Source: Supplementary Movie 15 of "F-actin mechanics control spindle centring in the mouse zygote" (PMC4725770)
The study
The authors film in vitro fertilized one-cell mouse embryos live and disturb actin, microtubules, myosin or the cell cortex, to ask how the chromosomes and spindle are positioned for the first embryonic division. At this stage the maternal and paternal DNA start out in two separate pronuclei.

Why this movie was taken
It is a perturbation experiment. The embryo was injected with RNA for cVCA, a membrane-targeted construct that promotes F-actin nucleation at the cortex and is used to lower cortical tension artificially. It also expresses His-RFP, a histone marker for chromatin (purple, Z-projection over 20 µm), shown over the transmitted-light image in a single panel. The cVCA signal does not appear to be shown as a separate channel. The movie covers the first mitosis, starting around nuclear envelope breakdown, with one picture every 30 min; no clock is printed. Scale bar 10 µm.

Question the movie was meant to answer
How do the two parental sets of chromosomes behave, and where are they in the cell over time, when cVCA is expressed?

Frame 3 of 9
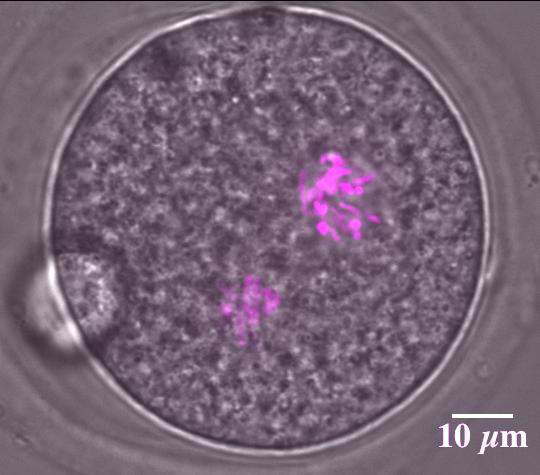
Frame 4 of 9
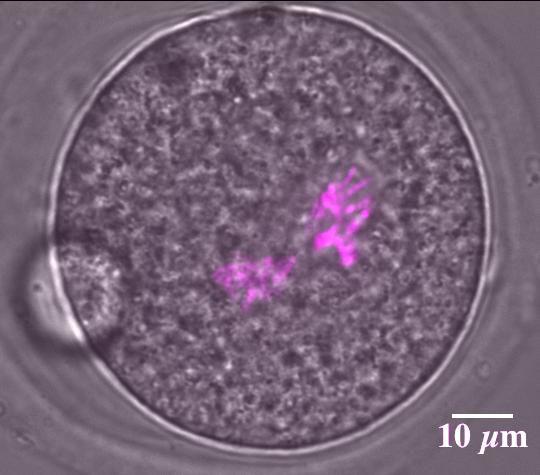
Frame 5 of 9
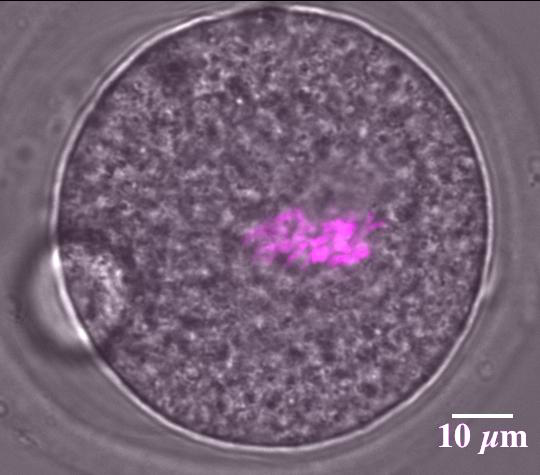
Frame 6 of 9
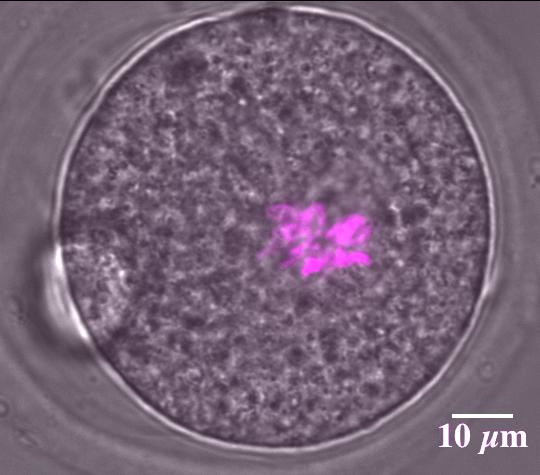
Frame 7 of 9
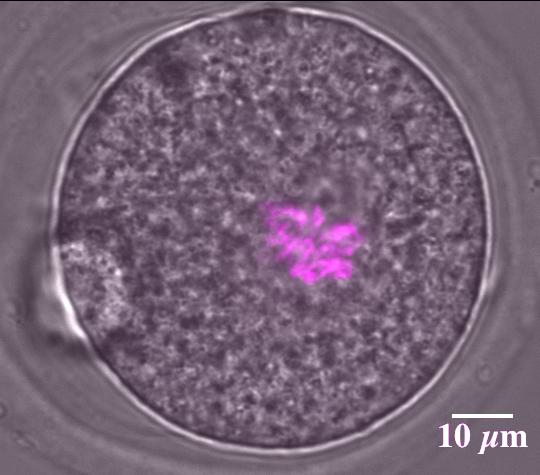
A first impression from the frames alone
The parental pair appears to turn about 90° in one direction before anaphase, so the chromatin stretches roughly across the parental axis. Seen: the line from the fainter (smaller) to the brighter (larger) set lies at about 50° to the horizontal in frames 2-3, about 33° in frame 4 and near 0° in frame 5. If brightness still marks the sets, it tilts the other way by about 20-30° in frame 6 and 45° in frame 7. The anaphase thread in frame 9 lies at about 57°, roughly perpendicular to the frame 7 axis and within about 10° of the original pronuclear axis. The polar body and a dark inclusion near the cortex barely move, so the whole cell has not rotated by this much. Inference: the joined spindle assembly turns inside a still cell. It could be swinging freely because cortical anchoring is weak, or two half-aligned parental spindles could be rotating into register. The notes describe 'shuffling' but not a consistent direction. Angles are by eye in projection, and parental identity after frame 5 rests on brightness only.

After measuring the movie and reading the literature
Parental chromosomes turn while joining before dividing
In one mouse zygote with a softened cortex, the line joining the two parental chromosome groups swings by about 55° as they come together while the cell stays still; a further turn afterwards is uncertain, and other zygotes of the study turn too.

In the mouse zygote the maternal and paternal chromosomes condense apart and must come together on one metaphase plate. The first reader saw the line between the two sets turn by about 90° in a cVCA embryo before anaphase. I cannot test the cause: no spindle poles, parent-specific labels, depth data or second cVCA embryo are available. What follows is one embryo.

The first part is secure. The joining line lies at 55°, 51° and 35° in frames 2-4, and the merged mass at 179° in frame 5, a clockwise turn of about 55°. The cell does not turn in plane: registering its peripheral cytoplasm gives at most 1° per step. Between frames 1 and 2 the line moves 8° the other way.

The second part is not secure. In frames 6 and 7 shape (168°, 151°) and brightness (-22°, -54°) continue in the same sense, but the mass is nearly round and the brightness axis is not clearly beyond random texture (p up to 0.21). Brightness is also a poor parental label: the sets differ 3:1 in frame 2 and 2:1 in frame 4 despite similar expected DNA content. The total of 84° or 109° is provisional.

Anaphase chromatin lies at 55-56°, 84-85° from the frame 7 shape axis but 70° from its brightness axis. Separation across a plate is expected; the control does it at 86°. Frames 8-9 also look abnormal.

Turning is not special to cVCA. Both other embryos filmed during approach turn, in the opposite sense: the control by 28-37° and a cytochalasin embryo by 28° or up to 73°. Even with nocodazole the merged chromatin axis drifts by 28° in 3 h, so turning need not be spindle-driven.

The best explanation, at about 60%, is that two parental spindles swing into register, as established for mouse and seen live in cattle. Against it, chromosome arms in frames 5-7 point nearer the plate axis than the later anaphase axis, though weakly. Loose cortical anchoring is about 7%.

The paper prints these frames in Figs 6c and 8a and plots both centroids in Fig. 6b, but I found no rotation measurement in the text or in the supplement text searched. Supplementary figures were not viewed as images. It already ties the first cleavage plane to pronuclear position. A human paper on zygotic spindle orientation was unreadable. I judge this a real, mostly ordinary reorientation; only three-dimensional pole tracking in many embryos could show an effect of tension.

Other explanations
1. Free swinging from weak cortical anchoring under cVCA (about 7%). FOR: larger net turn than the one control. AGAINST: 1 embryo against 1; the cytochalasin embryo may turn by up to 73° and the control by 37° from its f3; the secure cVCA part is only about 55°; the paper finds metaphase movement amplitude unchanged by cVCA, though by centroid, which cannot report rotation.
2. Apparent turn in f6-f7 from plate tilt in Z, mixing or brightness drift (about 40% for this part alone; can coexist with the best explanation). FOR: the sets differ 3:1 in integrated signal in f2 and 2:1 in f4 though they should hold similar DNA, so brightness probably also reports depth, stack truncation or display scaling (depth is inference); the mass becomes round. AGAINST: shape and brightness move in the same sense.
3. Passive two-body drift during congression, with no rotation of an assembly (about 20%). FOR: most of the secure turn occurs before or at merging, when there may be no joined assembly to rotate. AGAINST: not separable without poles.
4. Whole-cell roll: excluded in plane (at most 1° per step); out of plane untested, though the polar body and inclusion stay visible in every supplied frame.
5. Abnormal anaphase: f8-f9 show a bright central mass and a thread with one clear end mass, so the f9 axis may be that of a chromatin bridge or of a division partly outside the stack. It agrees with f8 within 1°.

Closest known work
Nearest opened: PMC8563290 (passages). It summarises mouse dual spindles that assemble separately and then align their axes; in live bovine zygotes 'the two spindles aligned their axes in parallel'. Same: reorientation during parental union. Differs: spindle labels, no cVCA, no turn of the parental line in the passages read. Left as new: only a measured turn of about 55° (possibly 84-109°) in one cVCA embryo.
PMC6814755 (opened, passages): orientation of apposed mouse pronuclei best predicts the first cleavage plane (citing Hiiragi & Solter 2004); its passages differ on whether the plane runs along or across that line. No cVCA, no tracking of sets.
PMC13221487 (opened, passages): human pronuclear axis and cleavage plane aligned or misaligned; different species and measurement.
PMC11286845 (human zygotic spindle orientation; seen in a reference list only, not readable): possibly closest, unchecked.
PMC7125192 (abstract only): low cortical tension impairs chromosome alignment in oocytes.
PMC8722392 (opened, passages): lagging chromosomes in 1 of 37 control zygotes; relevant to f8-f9 only.

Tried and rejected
Whole-cell rotation by polar registration: at most 1° per step. Arm direction by structure tensor as a spindle-axis proxy: approached the anaphase axis in s17 (52, 67, 73°, anaphase axis 73°) but wandered in s10 (15, 52, 163°, anaphase 28°) and in the main movie, so not relied on, although it counts against a finished plate in f5-f7. Linear brightness gradient: gave 125° in f2 and -13° in f4 where the true lines are 55° and 35°, so it failed its positive control. The bright-versus-faint centroid method gave 63-64° (f2), 52-55° (f3) and 27-31° (f4), within about 9° of the separated sets, and was used. On merged masses in the other movies it was mostly not above random texture (s10 f4-f5 p = 0.10-0.59; s12 f2 0.09-0.33; s17 0.27-0.99), so parental axes there rest on shape. A check returned no output and was rerun as a check. Seven literature searches listed no paper on rotation of the parental assembly under low tension.

